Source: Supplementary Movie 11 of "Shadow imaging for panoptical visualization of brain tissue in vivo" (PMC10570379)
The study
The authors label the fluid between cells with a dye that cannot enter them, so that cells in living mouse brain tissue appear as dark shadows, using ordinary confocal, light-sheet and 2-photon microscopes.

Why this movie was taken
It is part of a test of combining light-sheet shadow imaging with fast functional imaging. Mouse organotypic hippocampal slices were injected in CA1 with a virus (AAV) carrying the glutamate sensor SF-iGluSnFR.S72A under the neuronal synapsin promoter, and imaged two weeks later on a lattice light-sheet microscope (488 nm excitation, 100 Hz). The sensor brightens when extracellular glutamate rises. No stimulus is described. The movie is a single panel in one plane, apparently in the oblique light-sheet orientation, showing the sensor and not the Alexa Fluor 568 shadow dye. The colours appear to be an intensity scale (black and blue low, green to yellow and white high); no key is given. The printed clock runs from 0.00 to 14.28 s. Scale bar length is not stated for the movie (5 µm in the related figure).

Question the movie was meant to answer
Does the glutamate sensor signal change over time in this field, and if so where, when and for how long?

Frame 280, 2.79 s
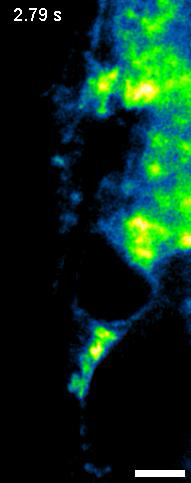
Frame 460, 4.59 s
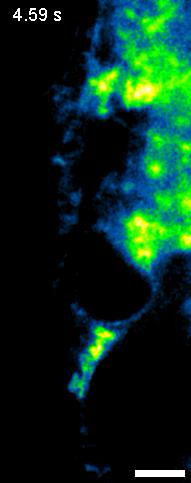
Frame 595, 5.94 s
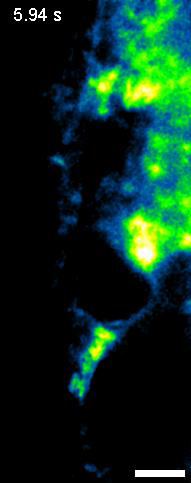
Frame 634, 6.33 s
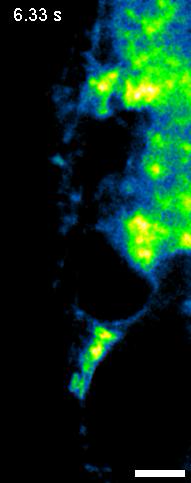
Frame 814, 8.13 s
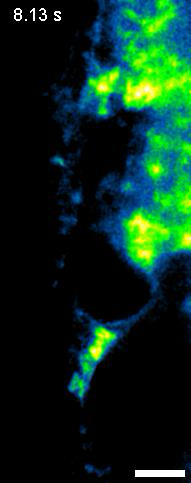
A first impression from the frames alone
The second glutamate event is compound: a gentle foot, a jump, a dip and a second peak, and it outlasts the larger first event. Seen: the sensor climbs from about 5.85 s, jumps to saturation by 5.94 s, loses about half its saturated core at 5.97 s, regains it from 6.03 to 6.09 s, still has a saturated lower core at 6.12 s, and is near baseline by 6.33 s. The first event was one abrupt rise with a larger core, yet was shorter (about 0.3 s against 0.45 s). The notes measured similar final decays, about 0.1 s. Inference: release was repeated or staggered over about a quarter of a second, as in a short spike burst, asynchronous fusion or neighbouring boutons firing in turn. Slower clearance alone would not produce a foot and a second peak.

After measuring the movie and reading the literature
Second glutamate pulse is drawn-out, multi-step release
In one small patch of cultured hippocampus next to a nerve cell body, the first of two spontaneous glutamate pulses was a single puff, while the second, about 4.6 seconds later, built up in steps with a brief notch over roughly a quarter of a second, which fits repeated or prolonged release at nearly the same spot.

What cannot be tested comes first. There is one compound event, in one patch of one movie, no drug and no presynaptic signal, and no other glutamate movie. The cause of the event is therefore untested; only its shape is measured.

A small patch of neuropil beside a cell body brightens twice with a neuronally expressed glutamate sensor. The first reader said the second brightening is compound. It is, in 1 of the 2 events.

The movie is a colour display that clips to white, so I measured pixels around the patch that never clip. Event 1 rises to its peak in one 30 ms step, then falls. Event 2 has a foot of about 8-14% at 5.85-5.91 s, jumps to 34.5% at 5.94 s, falls to 27.1%, recovers to 36.7% at 6.03 s, stays near there until 6.09 s and is almost back by 6.33 s. Frame noise around a smooth event did not produce such a notch in 6000 simulations for three of four traces (0.03% in the fourth). Against real quiet frames the margin is thinner, and the notch is not significant in the smallest spots. Pixels that stay green show the same course. References lack the pattern, although a right-edge spot rises slightly in both events.

Both events decay in about 0.1 s, but event 2 is 0.25 s wide at half height against 0.09 s. Deconvolution gives one impulse for event 1 and, for event 2, weak input, a strong pulse, a gap of one sample and further input; the gap survives decay constants of 0.08-0.15 s. Slow clearance alone does not explain this. Repeated or prolonged release does. A countable burst is not shown: broad input plus one pulse fits better than discrete pulses, and no model fits fully.

The foot begins most strongly in the lower core. It is more compact than event 2's decay, but not clearly more than event 1's. No moving source is seen, so boutons firing in turn is unsupported.

The source paper already plots this. Fig. 3g, ROI 2, shows a single spike, then a lower, broader, double-peaked event, with a flat control; the text does not describe the shape. The 100 ms bar conflicts with the movie clock about tenfold. The supplements add nothing on it.

Transients tied to spike bursts (PMC6157837), out-of-step release sites (PMC6558140), asynchronous release (PMC9206079) and slow sensor decay (PMC7255799) are known. This is a real but ordinary, already plotted feature.

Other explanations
1. Clipping or display artefact: about 2%; non-clipped pixels keep the shape.
2. Illumination, drift or focus: about 2%; references lack the pattern.
3. One release with slower clearance: about 5%; similar decay, poor single-event fit.
4. Smooth prolonged release, notch by chance: about 10%. Simulation disfavours it and the authors' 100 Hz trace also draws two peaks (same recording, so not an independent replicate). The thin margin over real quiet frames and the absence in small spots keep it open.
5. Cause, untested: burst or asynchronous release from one or a few boutons is my default (about 65%); glial release about 15%; other or unknown about 20%. Neighbouring boutons firing in turn: half-height is reached at frame 595 in every trace measured (rim, patch, box, green-only) and centroids move 1-2 px, so no moving source is seen; the lower core leading the foot leaves a second, wider contributor possible.

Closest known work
Nearest: the source paper itself, PMC10570379 (opened), which plots this event in Fig. 3g.
PMC6157837 (opened): organotypic slices, CA1, neuronal iGluSnFR; spontaneous transients in phase with spike bursts; decay 57.6 ms wild type, 99.6 ms Rett. Same preparation and time scale; differs in being field-wide and mostly Rett tissue.
PMC6558140 (opened): release sites in giant mossy-fibre boutons out of step in spike trains, organotypic slices. Differs: CA3 boutons, sparse label, evoked.
PMC9206079 (opened): asynchronous release lasting tens to hundreds of ms, SF-iGluSnFR. Differs: evoked, single boutons.
PMC7255799 (opened): iGluSnFR decays of 20 ms to 100 ms or more; sensor buffering can explain the 0.1 s decay.
PMC10550825 (abstract only): astrocytes capable of fast focal glutamate release.
Left as new: only the description of the foot, the deconvolved pause and the larger total of one plotted event.

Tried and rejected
Clipping, drift, illumination, repeated frames, slower clearance, single smooth event, notch by frame noise. A moving source was looked for and not found. Discrete two- and five-impulse models did not beat broad input plus one impulse. My earlier figure of 1.6-1.7 for the summed signal was too narrow; it is 1.4-1.7. SI Movies 12 and 13 gave no replicate.

